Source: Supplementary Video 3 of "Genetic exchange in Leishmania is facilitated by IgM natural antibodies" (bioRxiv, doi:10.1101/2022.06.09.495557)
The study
The authors ask which factors in host blood, taken up by the sand fly vector but absent from standard culture medium, affect Leishmania parasites and their genetic exchange. They grow the parasites with or without adult serum or its components, and also study them in sand flies.

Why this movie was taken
It is part of the basic description of live parasites in serum-supplemented medium. It shows Leishmania major metacyclic promastigotes (the strain is not stated for this movie) in culture medium with 20% fetal bovine serum plus 5% inactivated adult dog serum, filmed 180 min after seeding. Companion movies show the same condition at 30 min, and medium without dog serum. Single panel, transmitted light (phase contrast according to the methods), greyscale, with no fluorescent marker. Scale bar 20 µm (yellow, lower right). No clock is printed; the frame interval and total real duration are not stated.

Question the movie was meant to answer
How are the parasites arranged, and how do they move and interact with one another, about three hours after seeding in medium containing adult dog serum?

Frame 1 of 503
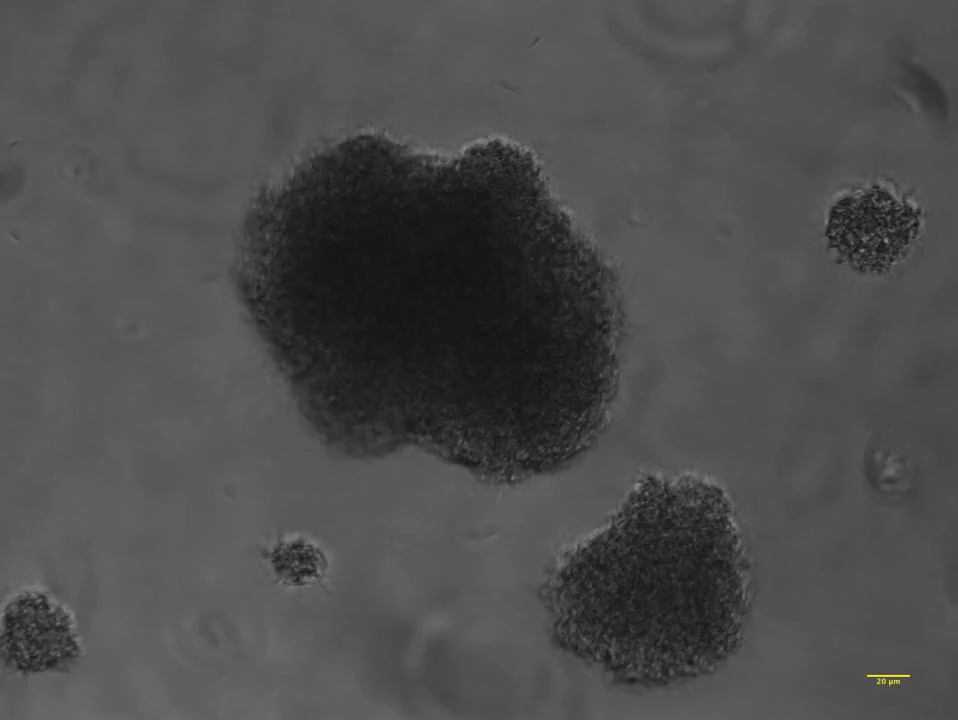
By three hours in dog serum, these Leishmania major promastigotes are mostly packed into multicellular clumps, with only a few slender cells free in the medium. Metacyclics are the infective stage from the sand fly: narrow, normally non-dividing cells with one long anterior flagellum. In other work, its beat, usually running from tip to base, pulls the cell forward, so unattached metacyclics swim fast and disperse.

The clumps range from about 30 µm to roughly 175 µm across, far larger than a single cell body. The largest is opaque at its centre, as expected of parasites stacked many layers deep, while individual cells give its thinner margin a grainy texture. Fine projections fringe the smaller clumps, probably flagella or cell ends. The lobed outlines of the two largest suggest smaller clusters fused, though uneven recruitment would look similar.

Something in adult serum probably bridges parasite surfaces. Multivalent antibodies such as IgM are good candidates; complement lysis is less likely if "inactivated" means heat-treated. Close packing could also bring parasites near enough for genetic exchange, but this frame cannot show that. The coming frames test whether clumped cells still beat their flagella, and whether they join, leave or stay bound.

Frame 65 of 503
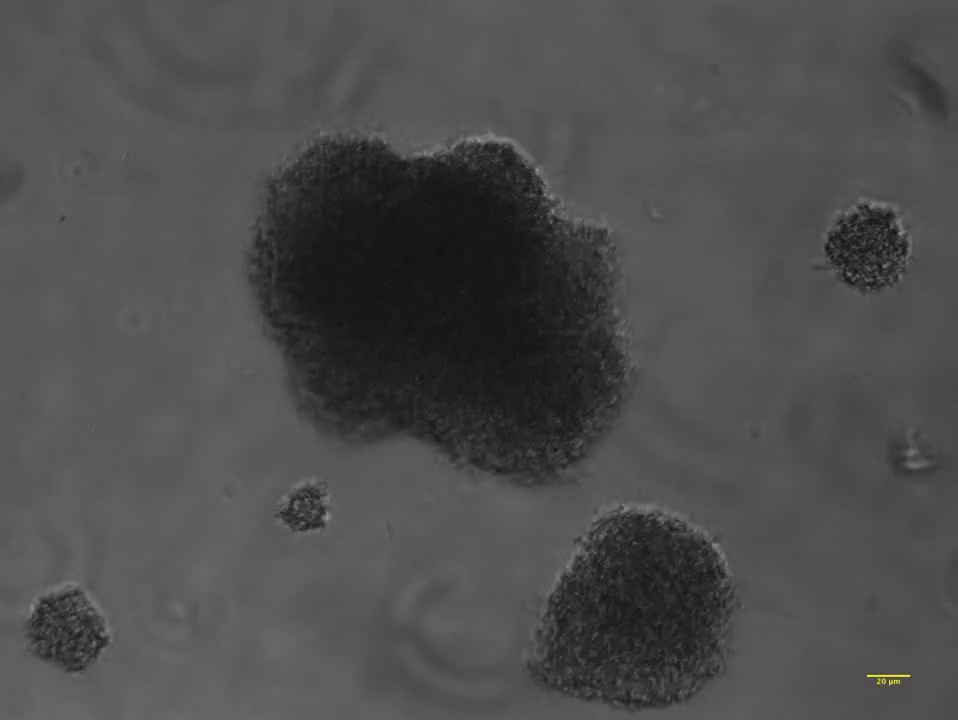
The clumped parasites are alive and still pushing: their flagella probably keep beating while the cells stay bound, so each clump shifts and deforms as a unit. Within a few frames the grainy pattern inside the smaller clumps changes, which fits bound cells that keep moving, although rolling would add to it. The clumps move independently. The smallest travels about 25 µm toward the largest, the lower-left one about 14 µm inward, and the right-hand one about 9 µm in another direction. These differing directions argue against stage drift or simple uniform flow, although local currents, including those the parasites stir up, could contribute. With flagella pointing many ways, most thrust should cancel, leaving slow wandering rather than swimming.

The second-largest clump appears to turn, and its notched top becomes a smooth dome; the largest gains a shoulder along one side. The bonds therefore seem to hold cells together while allowing rearrangement, though tilting could also change these outlines. Such changeable lobes are weaker evidence of past fusion than I first suggested. No clumps merge or split here.

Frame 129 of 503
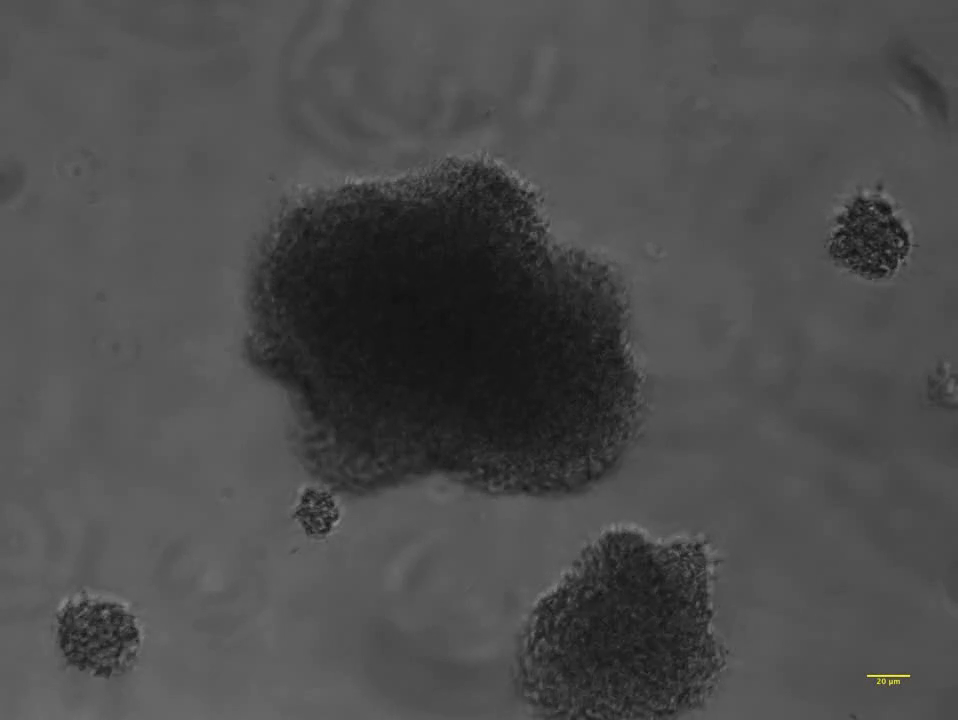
The parasites stay tightly bound while the clumps keep changing shape, probably because many flagella push against bonds that hold but can shift. In the largest clump, one upper lobe sinks about 25 µm and a new indentation deepens along the same side, while the neighbouring lobe drops only about 10 µm. The second-largest loses its smooth dome and becomes peaked and notched again. Such reversible outlines fit either cells rearranging or a lumpy mass rolling and tilting.

The smallest clump now lies almost against the largest. It moved only about 7 µm, so most of the gap closed because the large clump's lower lobe swung toward it. This shows how wandering clumps can meet, but attachment is unproven: that lobe is blurred, so the two may lie at different heights.

The right-hand clump reverses direction midway while the lower-left one keeps moving inward about 14 µm, again favouring self-generated thrust or local currents over uniform drift. No clump visibly splits.

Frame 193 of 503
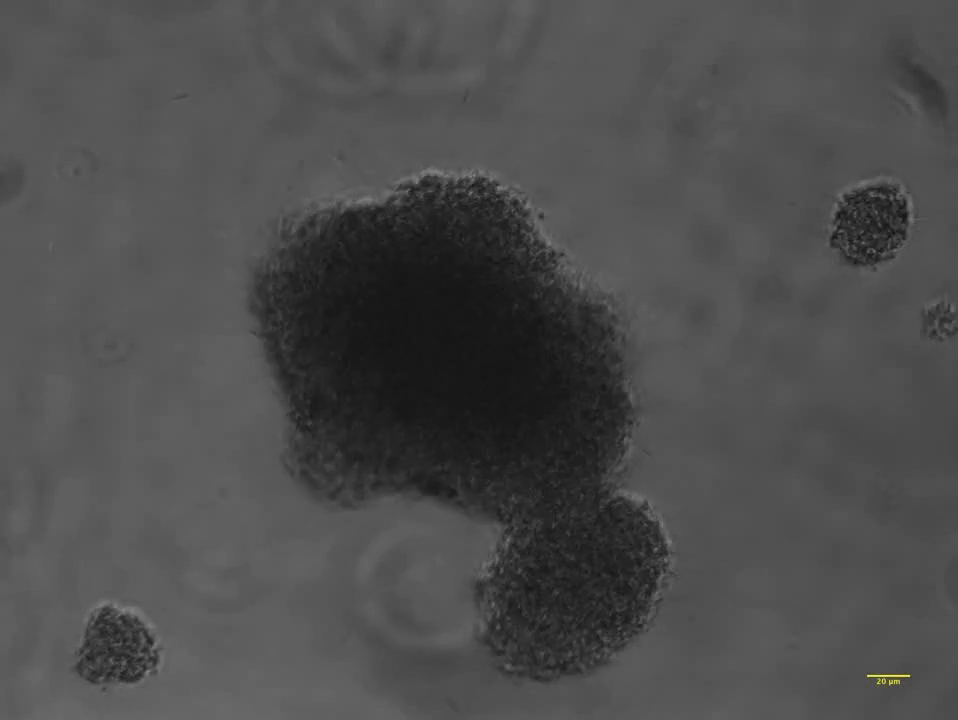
The clumps now grow by joining: parasites of the second-largest clump meet those of the largest, and a continuous bridge of cells forms between them. The gap stays nearly constant for about the first 30 frames while the second clump slides sideways along the larger one, then closes within about ten frames, and the bridge widens from about 35 to 50 µm. Probably, parasite surfaces stay sticky at the rims, and the first contacts let neighbouring cells bind in turn. The clefts beside the bridge remain, so the two masses have not blended into one. Some overlap in depth is possible, but the persistent, widening bridge favours real attachment.

The second clump loses its notch and looks rounder just before and during contact, through cell rearrangement or rolling.

The smallest clump touches the lower lobe and rides up over its flank. It stays sharp while the lobe beneath is blurred, so it lies at a different height, and by the end only a faint darker patch marks it. Its parasites have probably attached, but full absorption is not shown. These meetings strengthen my first suggestion that large lobed clumps arise partly by fusion. The other clumps remain separate.

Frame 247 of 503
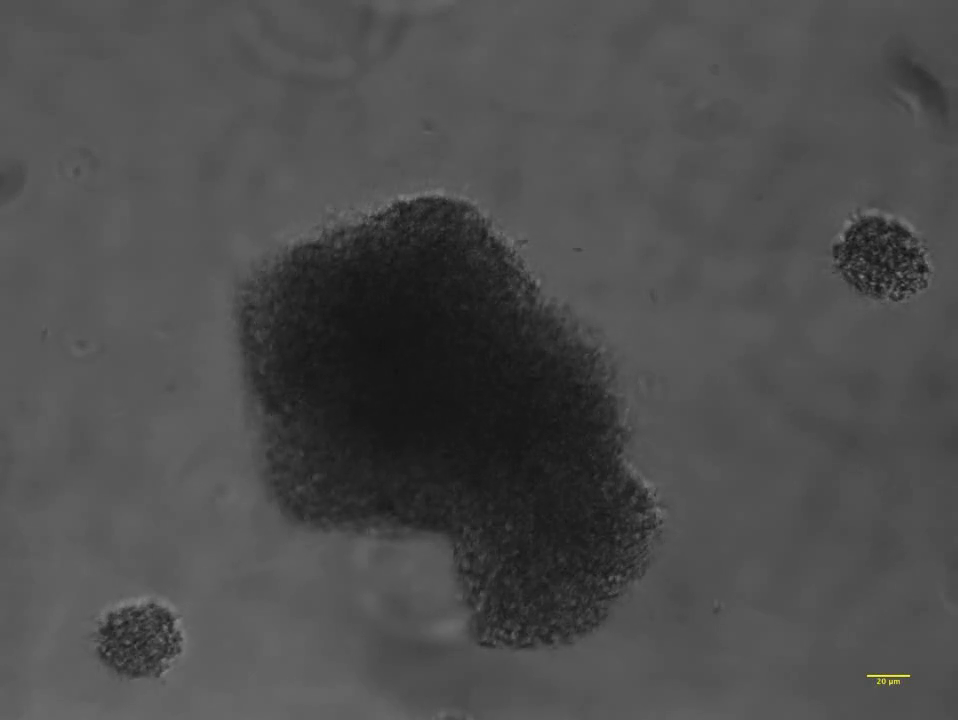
Two joins now progress, and parasites in both appear to rearrange after contact. A small cluster at least 15 µm wide, already partly in view at the edge of the field, comes into sharper focus and approaches the right-hand clump; it had drifted out of focus near that clump since the start. It touches as a distinct bud, shrinks to a bump, then disappears into a nearly round clump that has widened from about 37 to 45 µm, with about 15% more area. The added size favours true incorporation over simple overlap.

The larger pair fuses more slowly. Their bridge widens from about 50 to 90 µm, the outer cleft becomes a shallow dent, and the joined mass shortens from roughly 260 to 235 µm, although tilting could contribute. The inner cleft persists.

In other cohesive cell aggregates, rounding after contact resembles merging droplets and takes longer in larger masses. Here, beating flagella probably keep serum-mediated bonds breaking and re-forming, letting cells slide into fuller contact. The lower-left clump drifts about 11 µm inward and stays separate. A few slender cells remain free, and no clump visibly splits.

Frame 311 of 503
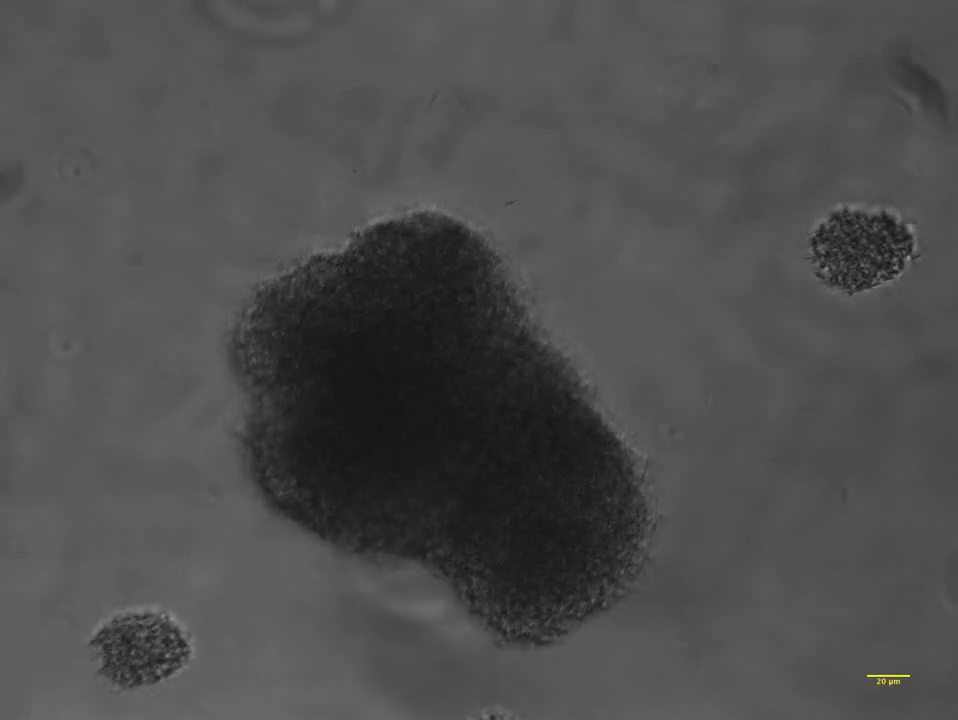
The parasites in the fused mass keep settling into fuller contact, and the inner cleft that persisted last time now gives way. It opens from a sharp, roughly 35 µm deep corner to a hollow about 15 µm deep, mostly in the first half of the interval, then more slowly. The shoulder on the opposite side also smooths out. Overall length barely changes, so cells probably slid into the notch or the joined lobe swung round; tilting could contribute. Rapid filling followed by slowing fits cohesive rounding, in which a sharply curved junction relaxes first.

The mass is still not round: small indentations appear along its upper and left margins. Flagellar pushing could keep roughening the surface while adhesion smooths it.

The right-hand clump moves about 10 µm inward and becomes oval without clear growth, while the lower-left one flattens slightly and stops moving inward. Its earlier approach was therefore probably wandering rather than directed attraction. Another granular cluster edges into view below. Slender cells remain free, and no clump visibly splits or fuses.

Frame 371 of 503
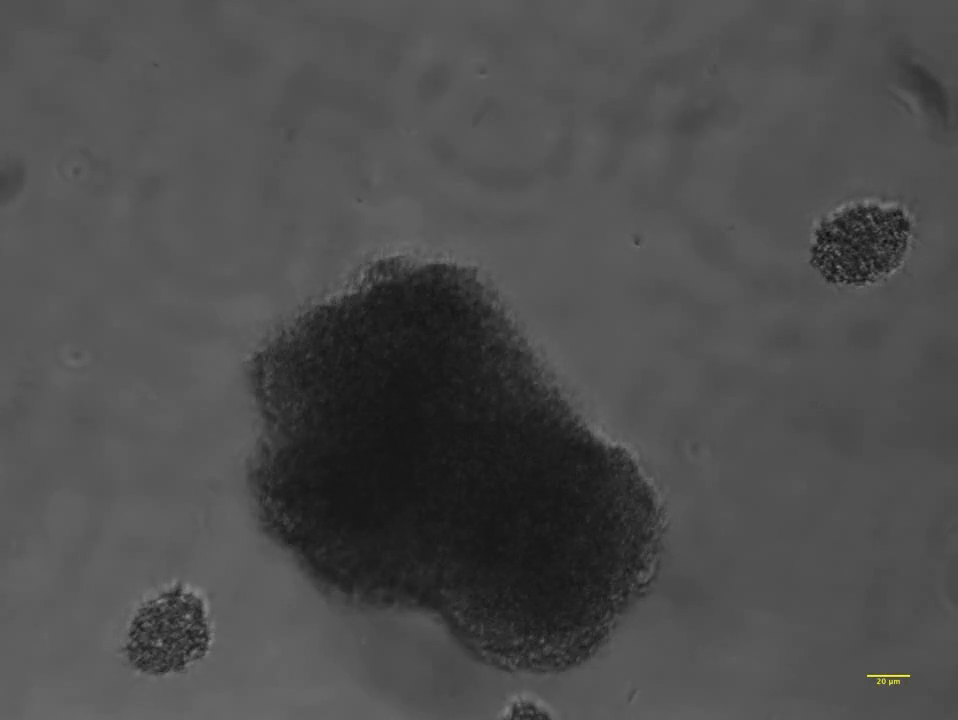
The fused mass stays one cohesive body but does not simply round up. Its upper end sinks about 22 µm while its lower end moves only 12 µm, so it shortens slightly. The inner hollow barely shrinks further, whereas a shallow waist returns on the opposite side, where I said the shoulder had smoothed out, and the left margin notches again. Flagellar pushing probably remodels the surface about as fast as adhesion smooths it, or the mass is rolling and showing different lobes. Either way, rounding is incomplete.

The lower-left clump turns upright and resumes moving inward, by about 15 µm, so its earlier halt was temporary. The right-hand clump drifts outward, then returns, as its oval tilts; wandering still explains both without directed attraction.

The cluster entering from below now lies about 13 µm from the fused mass, roughly half the earlier gap, mostly because the mass moved toward it. Another contact is possible, but none occurs yet. No clump visibly splits, and few slender cells remain free.

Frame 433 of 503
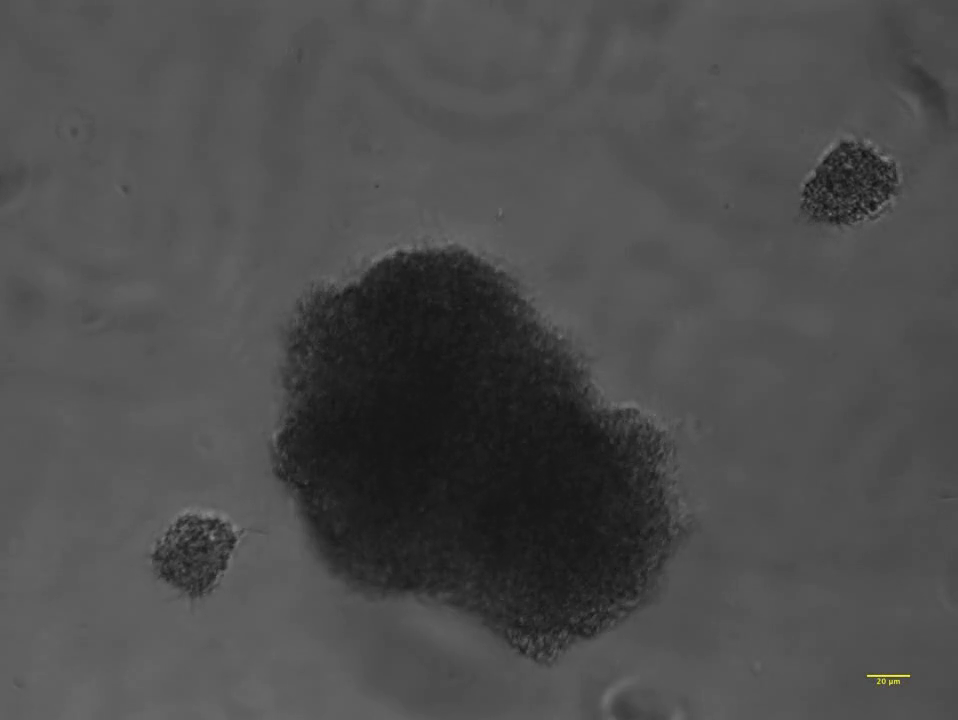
The fused mass takes in another group of parasites, and the contact I left open last time now happens. The cluster below it, about 25 µm wide, meets the lower rim early in the interval as a distinct bud. It soon becomes a pointed tip, then a broader granular bump that stays with the mass as it moves, favouring attachment over chance overlap. Parasites at the rim therefore probably remain sticky after three hours, and the small cluster spreads onto the larger one as bonds re-form.

The hollow beside this junction first deepens to about 20 µm while the bud protrudes, then opens out into a smoother curve that is still about 13 µm deep. The waist on the opposite side sharpens into a step without becoming deeper, so the mass is reshaping or rolling rather than simply rounding up.

Late on, the mass and both smaller clumps all move about 18–26 µm the same way and gather pace together, more than flagellar wandering would explain; bulk flow or stage movement is likelier. No clump visibly splits.

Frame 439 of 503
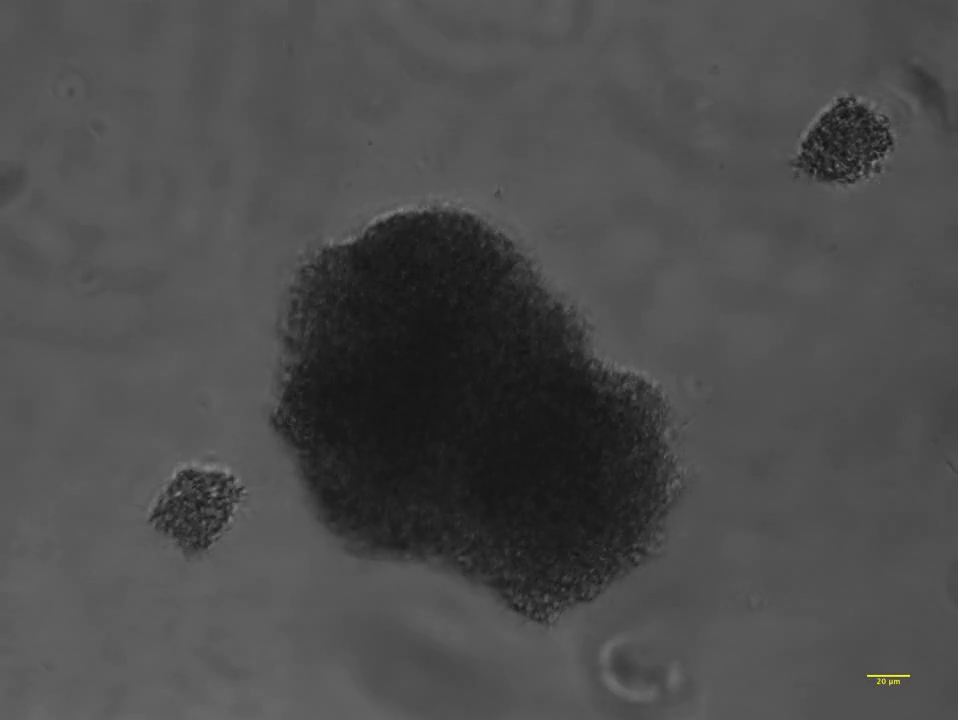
The parasites hold together while the whole field is carried along, so this short interval mostly shows how firmly they are bound. The fused mass, both smaller clumps and an out-of-focus object all move about 19–22 µm in the same direction, continuing the late jump. Flagella in separate clumps are unlikely to produce such matched motion, so stage movement or bulk flow explains it better, and this displacement says nothing about swimming or attraction. The dark object at the margin stays fixed while everything else moves, so it is probably dirt in the optics rather than a parasite.

Within the fused mass, the waist and left-hand notch persist, and the recently joined bump travels with it, as expected if its parasites are attached. The lower-left clump changes its angular outline slightly, and a fine projection from its edge disappears from view, probably a flagellum or slender cell that swung or left focus. No clump visibly joins or splits.

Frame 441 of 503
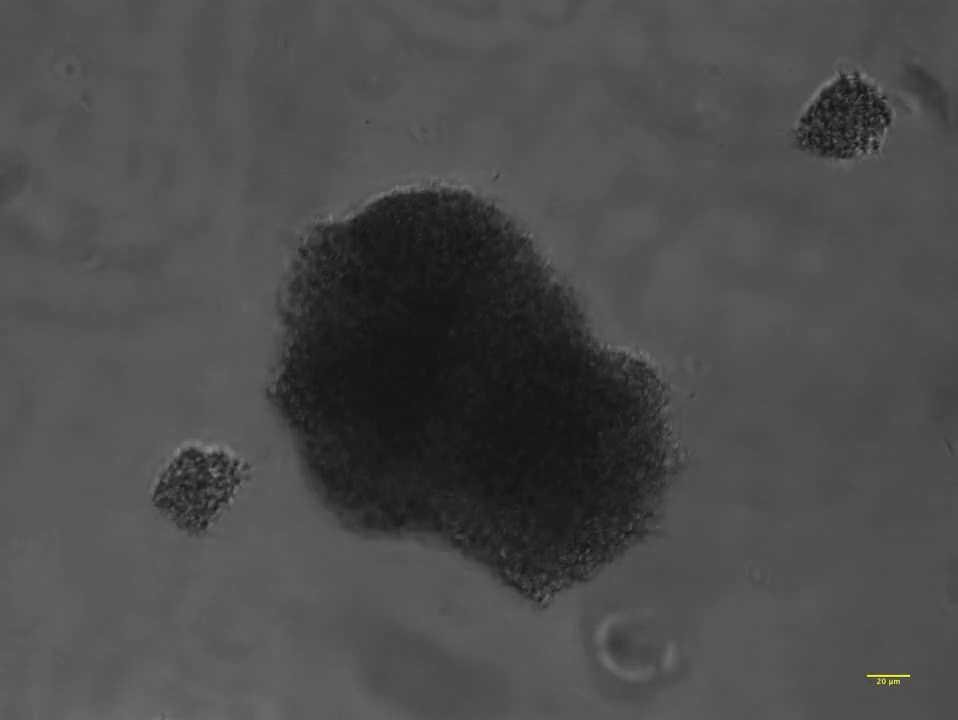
The parasites stay bound together, and over these few frames the clumps are mainly being carried along. The fused mass, both smaller clumps and the out-of-focus ring all shift roughly 10–12 µm the same way, and all move farther in the second frame step than in the first. Separate clumps speeding up together fits bulk flow or stage movement better than flagellar thrust. Parts on opposite sides of the mass advance by nearly the same amount, within about 1.5 µm, so no clear turning or stretching shows. Its waist, left-hand notch and recently joined bump all persist, which shows that the bonds survive the movement.

Activity specific to the parasites is clearest at the clump edges: fine projections around both smaller clumps change from frame to frame, and the right-hand clump's outline becomes slightly more peaked. These are probably flagella or cell ends swinging in and out of focus, as expected if bound cells keep beating, though single beats cannot be followed. No clump visibly joins or splits.

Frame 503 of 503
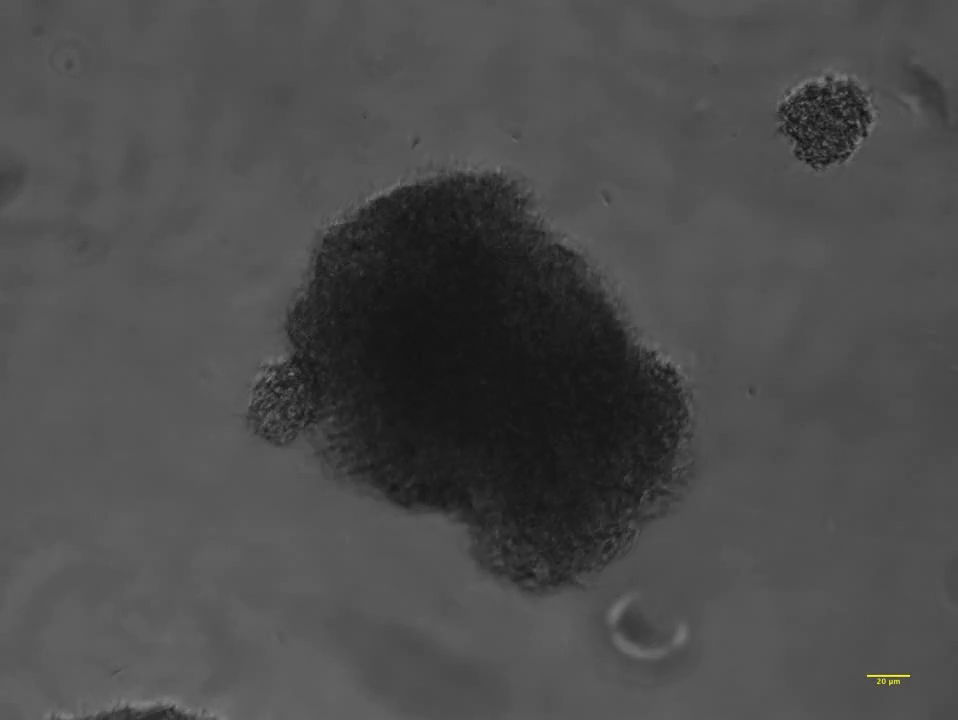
The fused mass gains another group of parasites: the lower-left clump, separate until now, closes a gap of roughly 25 µm and touches its flank late in the interval. The shared shift of the field stops abruptly within the first few frames, after carrying everything only a few micrometres. The clump travels about 55 µm in all, far more than the out-of-focus ring (about 11 µm), while the right-hand clump moves about 9 µm another way. Shared drift therefore no longer explains the motion; flagellar thrust or local currents probably do, and directed attraction remains unproven. The contact broadens, but the clump still stands out as a granular bud, so its cells have probably begun binding without yet spreading into the mass. The clump is sharp where the rim beside it is blurred, so overlap in depth remains possible.

Elsewhere the mass keeps reshaping or rolling: its pointed lower tip becomes a blunt lobe, the broad hollow beside it narrows into a sharper notch and the opposite waist softens. The right-hand clump rounds up.

A larger, fringed clump enters below. By the end, these parasites are mainly bound in mobile, deformable clumps that grow by repeated collision and adhesion, with no splitting seen. Genetic exchange cannot be judged here.

